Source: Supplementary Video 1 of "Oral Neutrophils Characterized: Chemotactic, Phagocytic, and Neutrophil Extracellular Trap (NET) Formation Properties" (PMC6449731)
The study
The authors isolate neutrophils from the venous blood and from oral rinses of healthy human donors and compare their chemotaxis, phagocytosis, bacterial killing and NET formation.

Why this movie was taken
It is the control (PBS, no chemoattractant) condition for blood neutrophils in the chemotaxis assay; companion movies use the chemoattractant fMLP and oral neutrophils. Cells attached to a BSA-coated coverslip are filmed in an Insall chamber with a 20x video microscope, one image every 30 s for 20 min. Single panel; PBS was at the top (North). No fluorescent marker is described; cells look bright on a dark background. Fifteen randomly chosen cells were tracked with MTrackJ in Fiji; coloured, numbered circles and lines are tracking overlays, one colour per cell. The mark "R" at top left is not explained. No clock is printed. Scale bar 100 µm.

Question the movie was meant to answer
How do blood neutrophils behave over 20 min with only PBS in the chamber: how much do they move, and is there any preferred direction?

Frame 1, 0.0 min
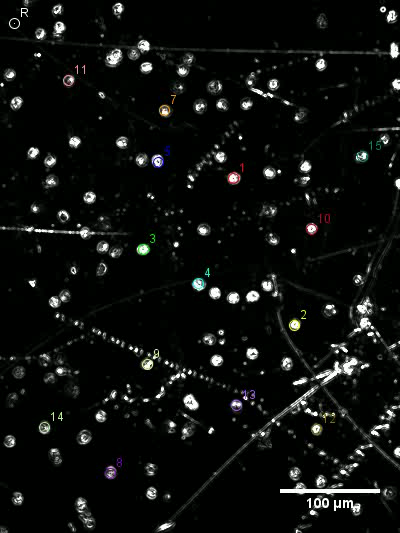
The system is a population of human blood neutrophils, short-lived phagocytes that have to leave the circulation and crawl toward infection. From other work, a neutrophil senses bacterial peptides such as fMLP through Gi-coupled formyl peptide receptors. PI3K and Rac signalling then builds an Arp2/3-driven actin front, RhoA and myosin II contract the rear, and β2 integrins provide grip where the cells adhere. Without a gradient, this machinery can stay quiet or polarize spontaneously in random directions. With only PBS, the experiment tests that baseline: how much the cells move unprompted, and whether drift or flow in the chamber imposes a false direction.

At the start, most neutrophils look unpolarized. The clearest cells, including most of the tracked ones, are compact and round, roughly 10–13 µm across, with bright granular interiors and no obvious broad leading edge or trailing tail. They lie scattered, with some pairs and small groups, and show no shared orientation toward the PBS side. A few less regular outlines could be early shape change or cells touching. The dim, ringed cells are probably out of focus, perhaps less firmly settled. The beaded and straight lines are probably scratches or debris rather than cell trails. One frame cannot show motility, and roundness does not prove the cells are inactive.

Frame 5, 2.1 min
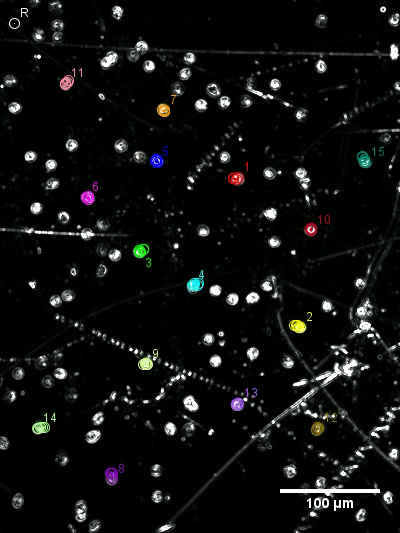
Over these two minutes the neutrophils mostly stay in place, consistent with an unstimulated population with little sustained crawling. Tracked cells end at most about 6 µm from where they started, less than one cell diameter, and cells 5, 7 and 10 barely move. In the study's companion fMLP movie, most tracked blood neutrophils instead travel about 40–100 µm toward the source in 20 minutes, roughly 2–5 µm/min net. Small shifts oppose one another: cells 4 and 14 move one way, cells 1 and 2 the other. Fixed debris moves a little over 1 µm away from the PBS side, so a shift of that size is field drift rather than chemotaxis; cells 8 and 15 go about 5–6 µm that way, more than drift explains.

Most outlines remain round, without a clear lamella or uropod, although a few untracked cells toward the lower left move farther, nearly a diameter. Several cells sharpen while others blur, supporting the earlier guess that some are loosely settled. Weak, transient actin protrusion could produce such steps, but so could thermal jiggling of poorly gripped cells; two minutes cannot separate them.

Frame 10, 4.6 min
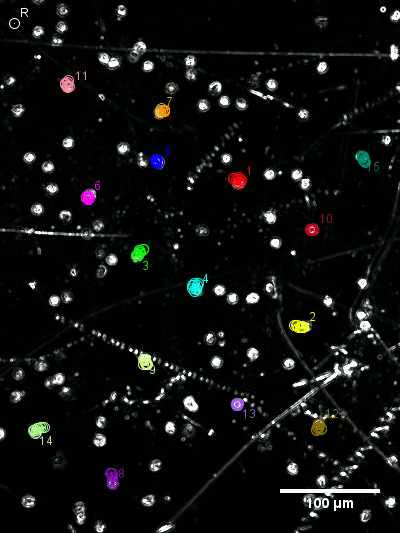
The neutrophils remain largely unpolarized and barely motile, but a few now make slow net displacements. Cells 2, 8 and 14 have crept roughly 8–10 µm since the start, close to one cell diameter or about 2 µm/min, while cells 5, 10 and 13 stay almost in place. Fixed debris is nearly stationary over this interval, so the continued movement of cells 3 and 8 away from the PBS side is not field drift, as the earlier shift largely was. It is not a common direction either: cells 2 and 14 move sideways in opposite directions, and 9, 12 and 15 shift slightly toward PBS. Several untracked cells toward the lower left move up to about 10 µm, also without one shared heading.

Such divergence argues against uniform flow and fits weak, uncoordinated protrusion, although rolling of loosely attached cells remains possible. The neighbour of cell 5 becomes irregular and lobed, perhaps an early shape change or simply a focus change. No cell clearly forms a sustained lamella and uropod.

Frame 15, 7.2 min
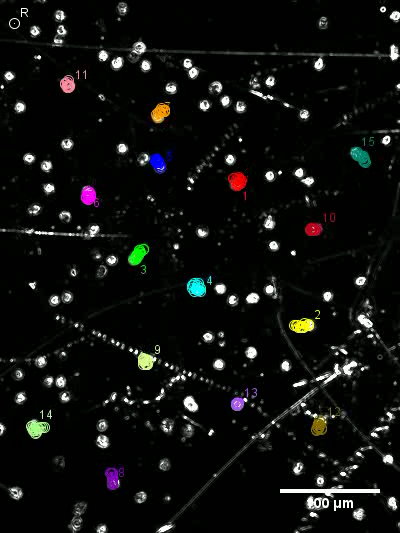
The neutrophils remain mostly round and local, but which cells move is changing. That fits brief, uncoordinated activity better than sustained migration. Cell 7, nearly still earlier, has shifted several micrometres away from the PBS side, and cell 5 also creeps that way. Cell 15, having returned to its starting point, now moves obliquely toward PBS. Cells 2 and 3 each add about 5 µm on their different headings, while cells 8 and 14 add little and cell 13 stays put. Near the lower left, two untracked neighbours move about 8–10 µm in roughly opposite directions, and another near the field edge travels about 14 µm, more than 5 µm/min, against the scratches that stay fixed.

These diverging paths still argue against a uniform flow or a shared chemotactic cue. Short-lived actin protrusions with intermittent grip could produce them, though rolling of weakly attached cells could too. The lobed neighbour of cell 5 looks compact again within about a minute, so it did not begin lasting polarization. Some dim cells sharpen while others fade, suggesting changes in height, perhaps settling or loosening, rather than activation.

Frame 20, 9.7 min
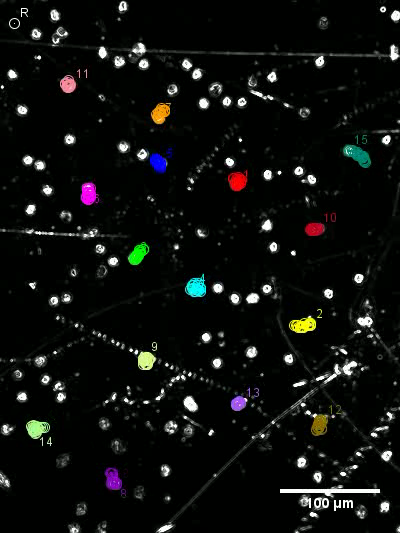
Most tracked neutrophils are still unpolarized and nearly stationary, but an untracked cell toward the lower left now polarizes and crawls. Within about 30 s it stretches from round to roughly 20 by 11 µm, with its long axis along its path, and it stays elongated for about two minutes as it heads obliquely toward the PBS side at around 7 µm/min, until the field edge cuts it off. A lasting long axis aligned with travel favours spontaneous front–rear polarity over rolling, although lamella and uropod are not resolved.

Cell 15 also keeps creeping obliquely toward PBS, adding about 8 µm to reach roughly 15 µm net, about 3 µm/min over this interval. This does not make a population bias: cell 6 shifts a few micrometres toward PBS, cells 4 and 8 sideways in opposite directions, while cells 1, 9 and 11 stay nearly put.

Between cells 8 and 14, a cell from a close pair slides about 15 µm sideways while dimming, and its neighbour dims almost in place. The moving cell may be loosening and rolling, or spreading into a thinner, lower-contrast shape; fixed scratches also begin to fade, so some dimming may be focus.

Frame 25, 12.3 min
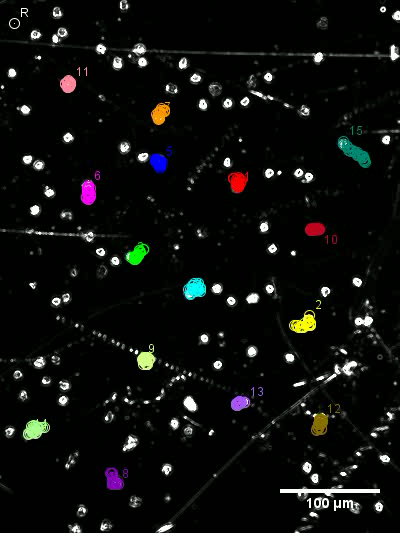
The tracked population is still at its low-motility baseline, but two untracked neutrophils in the lower-left region now change shape convincingly. Between cells 8 and 14, the dim cell that slid away from its neighbour sharpens and stretches to about 25–30 µm over roughly a minute, holds that shape briefly, then partly shortens as it moves about 12 µm. A second dim cell nearby also ends elongated. Such reversible stretching fits spontaneous actin protrusion followed by contraction, perhaps triggered by adhesion. The first cell can be followed as one object from its pair, which makes two touching cells an unlikely explanation; its earlier dimming therefore did not end in detachment.

Cell 15 adds about 9 µm on the same oblique heading, reaching roughly 24 µm net, further favouring slow crawling. Cell 2 makes a late step toward PBS and cell 13 a small sideways one, while 9, 10, 11 and 12 barely move. Shape activity and persistence therefore remain individual, without a population-wide direction. Fixed scratches fade over most of the field while cells turn sharper and more ringed, so that general change is probably focus moving off the glass, not activation.

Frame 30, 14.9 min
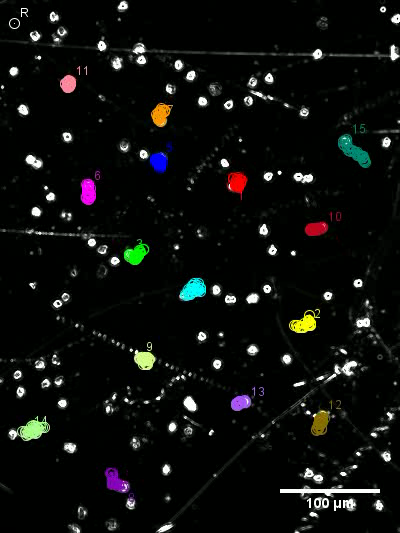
The neutrophils that were most active are settling back, so spontaneous motility in PBS looks episodic. Cell 15, the most persistent crawler, nearly stalls, shifting only about 2 µm after the previous 10. Its earlier run still fits weak crawling, but without a gradient nothing appears to sustain its front. The two stretched cells between 8 and 14 also become compact. One shortens within about 30 s and ends roughly 12 µm nearer the PBS side; the other rounds and dims almost in place. Actin-driven protrusion followed by myosin contraction would explain this, though loosening from the surface remains possible.

Meanwhile cell 8 resumes moving, about 8 µm sideways, while cells 3, 4 and 14 shift a few micrometres the opposite way and cells 5, 9 and 11 stay put. Activity therefore passes between individuals without a common heading. A few other neighbours look elongated only momentarily, too briefly to count as polarization.

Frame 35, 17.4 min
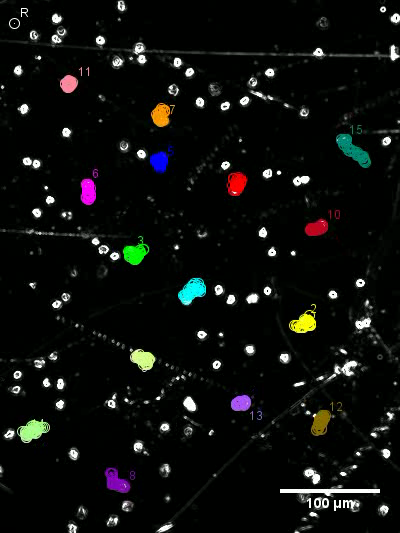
The neutrophils stay at their unstimulated baseline, with no front lasting long enough to produce directed migration. Cell 15 adds only about 2 µm, so its pause now spans roughly five minutes and its long run looks like a spent spontaneous bout. Cell 9, one of the quietest until now, begins to creep sideways, gaining about 4 µm. Cell 4 creeps about 5 µm obliquely away from PBS and cell 10 slightly toward it, while cells 5, 8, 11 and 13 hardly move.

The two untracked cells between 8 and 14 stay livelier. The one that had rounded and dimmed sharpens, becomes irregular and elongated to nearly 20 µm for about a minute and a half, then looks compact again, moving only about 5 µm. The other, which had moved toward PBS, goes about 7 µm back the opposite way without clear elongation. Transient protrusion probably competes with contraction without settling into a stable front and rear, though rocking on weak adhesion could look similar. Scratches stay fixed and headings still differ, so neither flow nor a shared cue is evident.

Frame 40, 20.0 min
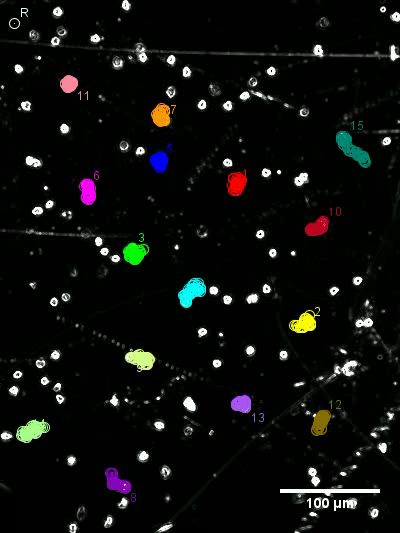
The neutrophils end the film at the same low-motility baseline: individual cells can start moving, but the population has not organised into migration. Between cells 8 and 14, the same untracked cell stretches again to about 20 µm over roughly a minute, then is compact, ending about 10 µm farther from the PBS side. This third extend-and-shorten cycle is probably protrusion followed by myosin contraction, though its rear and front cannot be told apart here. Followed back to the start, it has travelled about 60 µm, mostly sideways, roughly 3 µm/min. Cell 9 creeps about 5 µm further sideways. Cell 10 edges toward PBS and cell 4 slightly away, cell 15 adds a few micrometres, and 5, 11 and 13 stay nearly put.

Over 20 minutes, cell 15 reaches about 30 µm net, roughly 1.5 µm/min; the other tracked cells end about 3–22 µm from their start, with a median near 12 µm overall. Their headings diverge, so this control shows weak, individual motility without evident chemotaxis or sustained flow. It cannot show whether the quiet cells would respond to fMLP.

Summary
Blood neutrophils crawl by coupling actin protrusion at the front to myosin contraction at the rear, with integrins providing grip. In other work, fMLP organises this machinery along a gradient; with only PBS, it stays largely idle here. At 0 min most cells are round and unpolarized. By 2.1 min tracked cells have shifted at most about 6 µm, a little over 1 µm of it field drift shared with debris. By 4.6 min a few have crept 8–10 µm in different directions. Cell 15 first shifts away from PBS, doubles back, then crawls obliquely toward it, reaching about 15 µm net at 9.7 min and 24 µm at 12.3 min, then almost stalls, ending near 30 µm.

Some untracked cells are livelier. One elongates along its path after 7.2 min and crawls to the field edge at around 7 µm/min. Another, between cells 8 and 14, stretches and shortens three times between about 10 and 20 min and covers about 60 µm over the film. Protrusion and contraction probably drive this. Most other cells stay compact, and cells 5 and 11 barely move throughout.

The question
Blood neutrophils move little in PBS and show no clear preferred direction. Tracked cells finish about 3–22 µm from their start (median near 12 µm), except cell 15 at about 1.5 µm/min net. Cells 6, 12 and 15 go toward PBS, cells 1, 4, 7 and 8 away, and others mainly sideways or hardly at all; headings do not cluster among the 15 tracked cells or among about 50 untracked cells followed for most of the film. In the companion fMLP movie most tracked cells go 40–100 µm toward the source. Control cells in the same type of chamber likewise moved very little without obvious directionality [PMC4340045]. One film cannot exclude a small bias, cells that left the field or were lost are undercounted, and rolling may mimic some crawling. The film does not test responsiveness to fMLP.

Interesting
1. Motility is uneven and episodic: cell 15 reverses, holds one heading for about 8 min, then nearly stops, while two untracked cells move at rates like those in the fMLP film. They may be primed cells or have transient fronts that collapse. I am fairly sure of the behaviour, unsure of the cause. Longer tracking with an actin reporter in neutrophil-like cells, plus CD62L and CD11b staining of primary cells, would test this.

2. The cell between 8 and 14 stretches and shortens repeatedly as it advances, and a neighbour does so once. This could be polarization that fails to persist, perhaps from local differences in adhesion. My confidence is moderate: the first cell can be followed as one object, but focus moves off the glass in the second half and alters how outlines look. High-magnification imaging with Arp2/3 or myosin inhibitors, and adhesion imaging, would test this.

3. An untracked pair between cells 5 and 11, but nearer the field edge, starts about 20 µm apart, comes into contact by about 14 min and is still touching at 20 min. This could be chance encounter, adhesion or local signalling such as LTB4. Confidence is low. Comparing pairing with randomised tracks, then blocking LTB4 receptors or β2 integrins, would test it.

